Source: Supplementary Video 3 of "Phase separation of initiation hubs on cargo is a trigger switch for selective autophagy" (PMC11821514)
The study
The authors use budding yeast and human cells to ask how the autophagy machinery is organised at the surface of cargo destined for degradation. In yeast, one cargo is a particle of the protein Ape1; the scaffold protein Atg11 is recruited to it through the receptor Atg19.

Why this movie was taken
It is one of twelve example time-lapses of GFP–Atg11 in living yeast that also carry BFP–Ape1 and extra untagged Ape1, induced with 50 µM copper sulfate to give enlarged cargo particles. Cells were in mid-log growth, imaged at room temperature. Green is GFP–Atg11; magenta is most likely Vac8-mCherry, a vacuole membrane protein (inferred from the legends, as the frames carry no labels). BFP–Ape1 does not appear to be displayed. Single merged panel, small crop. The methods give 20 s between frames for the kymograph time-lapses; the interval for this file is not stated separately, and many file frames are repeats. No clock or scale bar is visible in the frames supplied.

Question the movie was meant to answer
How is the GFP–Atg11 signal distributed, and does it change over time?

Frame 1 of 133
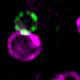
The cell is holding an enlarged Ape1 cargo particle against its vacuole, and the Atg11 scaffold coats that particle in separate clusters. Normally, the protease precursor Ape1 assembles into a dense particle in the cytosol, the receptor Atg19 binds its surface, and Atg19 recruits Atg11. Atg11 then gathers and activates the Atg1 kinase machinery, so that a membrane forms around the cargo and delivers it to the vacuole. Known work places this assembly at the vacuole surface, where Vac8 helps to anchor it. Excess Ape1 makes a particle too large to be enclosed easily, which spreads its surface out enough to ask whether Atg11 stays even, mobile or concentrated.

Here GFP–Atg11 outlines a dark core, presumably the undisplayed Ape1, as about half a dozen uneven foci with weak signal between them. The strongest cluster sits where the particle meets the vacuole and overlaps the probable Vac8 signal, as expected if the vacuole contact favours the gathering of Atg11. Vac8 rings the vacuole and also forms a dense patch beside the contact that lacks Atg11; this could be a nucleus–vacuole junction, where Vac8 is known to bind Nvj1. One frame cannot show whether the foci are stable, moving or merging.

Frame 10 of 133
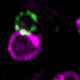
The Atg11 clusters keep their arrangement around the Ape1 particle while their contents shift slightly. The same foci can be matched from the earlier frame, with gaps still between them, so Atg11 is not spreading into an even coat over this short time. At the vacuole contact, the broad Atg11 cluster has become lopsided: a compact main body with a thinner arm reaching toward the Vac8 patch. The nearest focus on that patch's side has dimmed and blurred, and the one on the opposite side looks somewhat brighter.

Atg11 may be redistributing within the contact or exchanging with the cytosol, but a small tilt of the particle through the focal plane would look much the same, so net movement of Atg11 is not established. The vacuole outline flexes, yet the particle stays attached and the Vac8 patch persists, suggesting a stable tether.

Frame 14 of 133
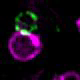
Atg11 stays concentrated where the cargo meets the vacuole, and the cluster there fluctuates in shape without dispersing. The thin arm from the previous note has filled in, leaving a more continuous, lens-shaped cluster lying along the Vac8-marked membrane. That reversal makes the arm look like a passing fluctuation rather than the start of directed spreading. The neighbouring focus on the Vac8-patch side is still dim and has become irregular, with a faint strand toward the contact. This could be Atg11 linking or exchanging between clusters, but slight particle rotation or focus change fits equally well.

Around the rest of the particle, the foci remain recognisable and the gaps persist, including a clear one on the side far from the vacuole. Atg11 therefore appears held locally, perhaps by multivalent binding to Atg19 and to itself. The vacuole has rounded up while the particle and Vac8 patch keep their positions, so the contact withstands changes in membrane shape.

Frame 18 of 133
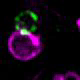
The Atg11 clusters remain separate, and the one beside the contact on the Vac8-patch side has drawn back into a compact, rounded focus. The faint strand that ran from it toward the vacuole contact is gone, so the two clusters did not merge. This weakens the idea of a lasting Atg11 link between them, though a brief exchange or a slight particle rotation remains possible.

The focus on the opposite side of the contact has lost about a quarter of its Atg11 signal, the largest change at any one focus here. The whole rim dimmed by only a few per cent, so this is a local fluctuation: Atg11 leaving that site, or the focus rolling slightly out of the plane.

The contact cluster has again become thicker on the side away from the Vac8 patch and tapers toward it, so its shape fluctuates back and forth while its position holds. Atg11 molecules probably rearrange within a cohesive assembly anchored to Atg19 on the cargo and to the vacuole surface.

On the far side of the particle, the long bright focus persists. The gap there is now less distinct, with only dim signal across it, too little to indicate that Atg11 is spreading into an even coat.

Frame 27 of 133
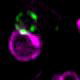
The Atg11 assembly at the vacuole contact shortens: the end nearest the Vac8 patch loses about a third of its signal late in this interval, while the core dims by less than a tenth. This is more than an even dimming of the whole cell would give, so Atg11 has left or moved out of view at that end of the contact. The core stays on the Vac8-marked membrane, suggesting that its anchorage outlasts the change.

The other clusters gain and lose signal independently while keeping their places on the cargo. The focus beside the contact on the Vac8-patch side stayed weak at first and then brightened into a compact spot, lying slightly nearer the contact, as the neighbouring end of the contact cluster weakened. Its recovery argues against steady loss of Atg11 there. Atg11 could have passed from the contact to this focus, but a slight roll of the particle through focus would also brighten one and dim the other. The focus on the opposite side fades a little further and now tapers into the contact cluster.

Away from the vacuole, two weak foci now read as one continuous arc, perhaps neighbouring assemblies joining, though they may simply be unresolved. The far-side gap has reopened, further evidence against Atg11 spreading evenly.

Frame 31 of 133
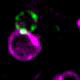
The Atg11 at the vacuole contact stays in its shortened form and looks slightly thicker, without leaving the membrane. Its length and total signal hardly change, and its overlap with the probable Vac8 signal is only slightly stronger. The end nearest the Vac8 patch has not regrown, so the shortening was not reversed at once. A cohesive assembly, held together by many weak bonds, could round up this way, but a small change in focus or particle tilt could also thicken it, and gain of Atg11 is not shown.

The continuous arc away from the vacuole has separated again into two weak foci, so the possible joining I suggested was at most transient. The focus beside the contact, opposite the Vac8 patch, is again distinct rather than tapering into the contact, at about the same brightness. The focus on the patch side dims slightly. The other foci and the far-side gap persist.

On the vacuole, the Vac8 patch stays beside the contact while a smaller bright spot on the opposite membrane appears to have shifted along it, consistent with a more firmly held patch on an otherwise mobile membrane.

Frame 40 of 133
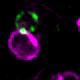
The Atg11 assembly at the vacuole contact stays compact while the membrane beneath it changes shape. The vacuole goes from nearly round to a tilted oval, flattened on the Vac8-patch side, and the patch becomes narrower without clearly lengthening. The cargo keeps its place beside the patch, further evidence for a firm tether. The contact cluster retains its rounded body, with a short taper toward the patch, so its compact form has now lasted through several images.

Elsewhere on the cargo, the focus opposite the Vac8 patch falls to about half its brightness and then partly returns, and the weak foci above it again blend into an arc. This repeated joining and separating probably reflects small Atg11 clusters near the resolution limit, shifting or exchanging molecules, though particle tilt remains possible. The two stronger foci on the patch side remain distinct and bright, with a clear gap between them.

The small Vac8 spot that I described as shifting disappeared before a broader enrichment arose nearby, so it cannot be followed as one moving structure.

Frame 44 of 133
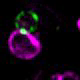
The Atg11 assembly at the vacuole contact holds its place and compact form while the vacuole is reshaped beneath it. The membrane carrying the Vac8 patch is now straighter, and the vacuole has gone from a tilted oval to a blunt wedge, widest away from the cargo. The patch stays on this flattened face beside the cargo. A nucleus pressing on the vacuole would explain both the flattening and the patch, if this is a nucleus–vacuole junction, but the nucleus is not labelled.

Around the cargo, the focus beside the contact on the patch side has dimmed again and become irregular, so its earlier recovery was another fluctuation. On the opposite side, the focus near the contact is now clearly separated from the arc above it. The long focus on the patch side and the far-side gap persist. Atg11 therefore still varies locally within a stable, discontinuous pattern, although slight particle tilt could contribute to these small changes.

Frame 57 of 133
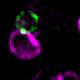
The Atg11 focus beside the contact on the Vac8-patch side gives up about a third of its brightness midway through this interval and does not regain it by the end. As it dims, weak Atg11 signal appears up the cargo rim toward the long far focus, then largely goes again. Atg11 may be dispersing from that site along the surface or into the cytosol, but a small particle roll or focus change is just as plausible, especially as faint signal appears over the cargo's interior. The focus on the opposite side blurs and dips, then mostly recovers. The long far focus remains bright and the far-side gap stays open.

The assembly at the vacuole contact holds its position. It becomes rounder early and stays so, leaving a thin, mostly Vac8-marked bridge to the Vac8 patch. Its signal falls slightly, by about 8%, so the Atg11 lost from the patch-side focus does not appear as a gain at the contact.

The Vac8 patch stays straight and dense, and now stands out against a dimmer vacuole membrane. The vacuole otherwise keeps its wedge shape, so the patch again behaves like a stable membrane domain.

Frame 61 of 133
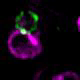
The Atg11 clusters beside the vacuole contact partly reconnect along the cargo surface, while the main contact cluster stays compact and in place. The focus opposite the Vac8 patch has sharpened again, and a faint strand now joins it to the contact cluster, so its earlier blurring was not lasting loss of Atg11. On the patch side, weak Atg11 signal now extends from the flanking focus up to the long far focus, narrowing the gap that had separated them. The bridge toward the Vac8 patch also shows more Atg11 relative to Vac8.

Atg11 may be exchanging through a dim pool between clusters, but the signal over the cargo's interior has faded at the same time, so a particle roll or focus change could have brought more of the rim into view. The far-side gap remains open, and Atg11 is still uneven.

The vacuole has become rounder away from the patch, while the patch stays dense and straight, again behaving like a firmly held domain.

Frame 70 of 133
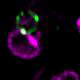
Atg11 draws back into separate clusters around the cargo, so the partial reconnection in the previous note did not last. On the Vac8-patch side, the strand joining the two foci is lost late in the interval: the far focus becomes short and bright, while the focus beside the contact first shows a compact spot, then stretches along the cargo's underside toward the vacuole. On the opposite side, the focus near the contact faded earlier and stays dim, while the weak arc above it later resolves into two foci. Loss of the links on both sides fits small Atg11 assemblies that intermittently exchange or touch, though particle roll could contribute.

The contact cluster swells slightly toward the cargo, then returns to a compact oval with strong Vac8 overlap, still anchored at the same site.

A faint Vac8-marked edge beyond the patch raises an alternative to a nucleus–vacuole junction: the patch could be two vacuole membranes pressed together.

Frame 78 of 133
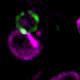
Atg11 now outlines the cargo more continuously than at most earlier moments, mainly on the side opposite the Vac8 patch. There, a weak focus first appears between the upper foci and the vacuole contact. In the latest image the side fills into one dim arc that runs into the contact cluster, which has lengthened along the cargo rim and overlaps less strongly with Vac8. Atg11 may be exchanging or spreading between neighbouring Atg19-bound sites, but a better-centred view of the rim would also join them, and earlier links like this were lost again.

On the patch side, the stretched focus now curves up along the cargo and the long far focus is less concentrated. The far-side gap persists, so the coat is still uneven.

The Vac8 patch narrows but stays beside the contact. The faint Vac8 edge beyond it is now an isolated spot, perhaps a small vesicle or a passing membrane fold, which weakens my suggestion of two vacuoles pressed together.

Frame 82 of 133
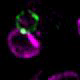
The Atg11 at the vacuole contact rounds up again into a compact spot, and the more continuous outline of the previous note breaks back into uneven clusters. The contact cluster no longer extends up the cargo rim. On the side opposite the Vac8 patch, the arc has thinned near the contact while a distinct focus has brightened higher up. As with earlier links, this one did not grow into an even coat. A cohesive Atg11 assembly held by many weak bonds could relax to a round shape this way, with the dimmer Atg11 around it exchanging or shifting, though a small focus change could also thin the arc.

On the patch side, the curved focus beneath the cargo has dimmed, while the long far focus stays bright and the far-side gap remains open.

The Vac8 patch holds its place beside the contact. The isolated Vac8 spot is dimmer but has not moved, so a freely drifting vesicle now seems less likely than something tethered nearby.

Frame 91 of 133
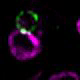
The Atg11 assembly at the vacuole contact flattens against the membrane again, so its latest rounding was another passing shape. It first tilts into a short oval, then lies along the vacuole with stronger Vac8 overlap. A small second spot containing both signals becomes clearer at the near end of the Vac8 patch, joined to the main cluster by a narrow bridge. Atg11 may be spreading a short way along the contact, or cargo and membrane may simply have turned to show more of it.

Around the cargo, the patch-side focus gathers briefly into a compact spot and then thins, while the arc opposite dims and partly recovers. The long far focus and the far-side gap persist, so Atg11 remains clustered.

The Vac8 patch shortens late in the interval as the vacuole becomes rounder and deeper. Broad signal across the vacuole's far end suggests sloping membrane in view, so tilt could explain some of that shortening. The isolated Vac8 spot brightens, then fades and blurs near the same place.

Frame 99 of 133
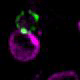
The Atg11 assembly at the vacuole contact gathers back into a compact, rounder cluster, and its brief extension along the membrane is not sustained. The second spot at the near end of the Vac8 patch dims early and stays weak, leaving only a faint bridge, which weakens my suggestion that Atg11 was spreading along the contact. The cluster's core now shows more Atg11 relative to Vac8. The cohesive assembly may have drawn toward the cargo, though a slight tilt would also reduce the overlap.

Around the cargo, the patch-side focus sharpens briefly, then dims into an isolated spot. The opposite side also brightens locally before thinning to a weak arc. The long far focus stays bright and the far-side gap remains open, so these fluctuations still leave the coat clustered.

The vacuole lengthens away from the cargo while the Vac8 patch holds its place and stops shortening. The isolated Vac8 spot sharpens again at the same site, further evidence that it is tethered.

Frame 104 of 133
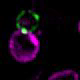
The Atg11 assembly at the vacuole contact shrinks, losing nearly a fifth of its signal, while the weaker clusters link up more smoothly around the cargo. The loss is partly at the end toward the Vac8 patch, where the faint Atg11 bridge breaks and leaves a small spot near the end of the patch. The cluster tilts but keeps its place and its Vac8 overlap on the vacuole side. The whole rim dims less, by about 7%, so Atg11 has either left the contact or tilted slightly out of view.

On the Vac8-patch side, the isolated spot lengthens into a short arc whose lower end reaches the near end of the patch. Dim Atg11 signal runs up toward the long far focus, which has become smaller and less bright by about a fifth. On the opposite side, the arc is smoother and brighter near the contact. Atg11 could be moving from the brightest sites into neighbouring ones, but a better-centred view of the rim would produce the same linked outline, as in earlier passing links. The far-side gap narrows slightly but stays open.

The Vac8 patch holds its place. The broad Vac8 signal at the vacuole's far end draws back toward the edge, which supports a small change in focus or tilt. The tethered Vac8 spot dims in place.

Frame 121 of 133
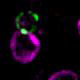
The Atg11 coat parts again on the Vac8-patch side but fills in on the opposite side, so the linked outline of the previous note was only partly lost. On the patch side, the short arc beside the contact contracts to a small spot, then becomes dim and diffuse, and its link to the far focus disappears, leaving a dark stretch of rim. The far focus narrows and fluctuates, ending slightly brighter than it began.

On the opposite side, the arc thins at first, with a focus near the contact. That focus then spreads upward into a longer, smoother arc, which ends slightly uneven but with more signal along its middle than at the start. Atg11 could have moved along the cargo surface from the focus into the arc, but a slight cargo roll would also smooth one side and blur the other. The far-side gap widens again.

The contact cluster stays the strongest and remains anchored, ending as an oval slanted toward the patch. Its signal dips and returns, as in earlier reversible fluctuations.

Beneath it, the vacuole briefly becomes pointed at its far end, then narrows and straightens opposite the patch. Cargo and patch keep their relative positions, so the tether tolerates this reshaping too. The isolated Vac8 spot brightens in place, consistent with tethering.

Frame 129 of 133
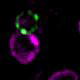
The Atg11 coat shifts its local balance once more while its overall pattern holds. On the side opposite the Vac8 patch, the arc first smooths out, then late in the interval gathers into a bright focus near the contact as its far end fades. The far focus shortens, and the dim patch-side focus sharpens slightly beneath the cargo, where weak Atg11 signal again bridges the contact cluster and the near end of the patch. Local exchange or clustering of Atg11 could do this, but so could a slight cargo roll.

The contact cluster rounds up and ends with less Vac8 overlap, still in place. The vacuole's far end becomes more tapered while the patch stays beside the contact; the isolated Vac8 spot fades to a blur, as it has before.

Across the movie, Atg11 has stayed clustered, with fluctuating smaller foci, a lasting far-side gap and its strongest assembly at the vacuole. The contact and the rest of the rim have both lost a little over 40% of their signal, probably much of it to bleaching, so the contact has not gained Atg11 at the expense of the other clusters. This suggests stable anchorage without net gathering there, though no autophagosome membrane is labelled and cargo enclosure cannot be judged.

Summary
In yeast, Atg19 on an Ape1 particle recruits Atg11, which is known to gather and activate Atg1 so that a membrane can form around the cargo, typically at the vacuole, where Vac8 binds clustered Atg11 and helps anchor the site (PMC8664900). Here an enlarged particle stayed attached to one vacuole from frame 1 to frame 129. The file holds 31 different images, each repeated about four times; if they are 20 s apart, the movie covers about 10 min.

Atg11 coated the particle in separate clusters, with its strongest assembly at the vacuole contact. That assembly lay along the membrane in frames 1–22, lost its end nearest the Vac8 patch at frame 27, and was shorter and rounder from then on, with brief extensions such as frames 87–91. Smaller foci brightened, dimmed and joined briefly, notably around frames 61, 78 and 104, then separated again. The vacuole changed shape repeatedly while cargo and Vac8 patch stayed together. No autophagosome membrane was labelled, so enclosure cannot be judged.

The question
The movie answers the distribution part clearly for this cell: Atg11 is uneven and clustered, strongest at the vacuole contact, with a gap on the far side of the cargo (frames 1, 27, 61, 91 and 129).

It answers the change part only partly. The overall pattern lasts, while foci fluctuate and links between them come and go. Two net differences exceed even dimming. The patch-side end of the contact assembly lost about a third of its signal between frames 22 and 27, while the core changed by under a tenth. The focus beside the Vac8 patch, bright up to frame 40, fell to about half by frame 52 and stayed weak. Neither was matched by a gain at the contact: contact and remaining rim both ended a little over 40% dimmer. Two other example cells dim by a similar amount, so bleaching probably explains much of this. Particle roll, focus drift and early saturation of the contact signal prevent a firmer account of where Atg11 went.

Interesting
A dense, mostly Atg11-poor Vac8 patch stays beside the cargo throughout. It could be a nucleus–vacuole junction that positions or borders the cargo site. Its persistence is clear, its identity a guess. Cells lacking Nvj1 still carry out bulk autophagy normally (PMC6899017), so such a junction may be only a neighbour. Label Nvj1 and the nucleus, and see where this cargo docks in nvj1Δ cells.

The far-side gap and the long focus beside it keep their places while smaller foci fluctuate. In work from the same group, Atg19 binds Ape1 weakly and stays mobile, and Atg11 phase-separates on that surface into "initiation hubs" that move to the vacuole and merge once autophagy is induced (PMC12674472). Lasting, unmerged clusters in these growing cells fit hubs waiting for that signal. I am fairly sure of the pattern, less sure of the cause. Image Atg19 with Atg11 in three dimensions, bleach single foci, and repeat after inducing autophagy.

The contact assembly changes shape without dispersing, as a cohesive, possibly liquid-like assembly might. It shortened without gaining signal, so this movie gives no support for net transfer of Atg11 toward the vacuole. Strong contact enrichment is not universal: another example cell (Supplementary Video 1) has an Atg11 ring without a comparable vacuole focus. Measure calibrated intensities in volumes, bleach half the assembly, and compare cells before and after induction and in vac8Δ.

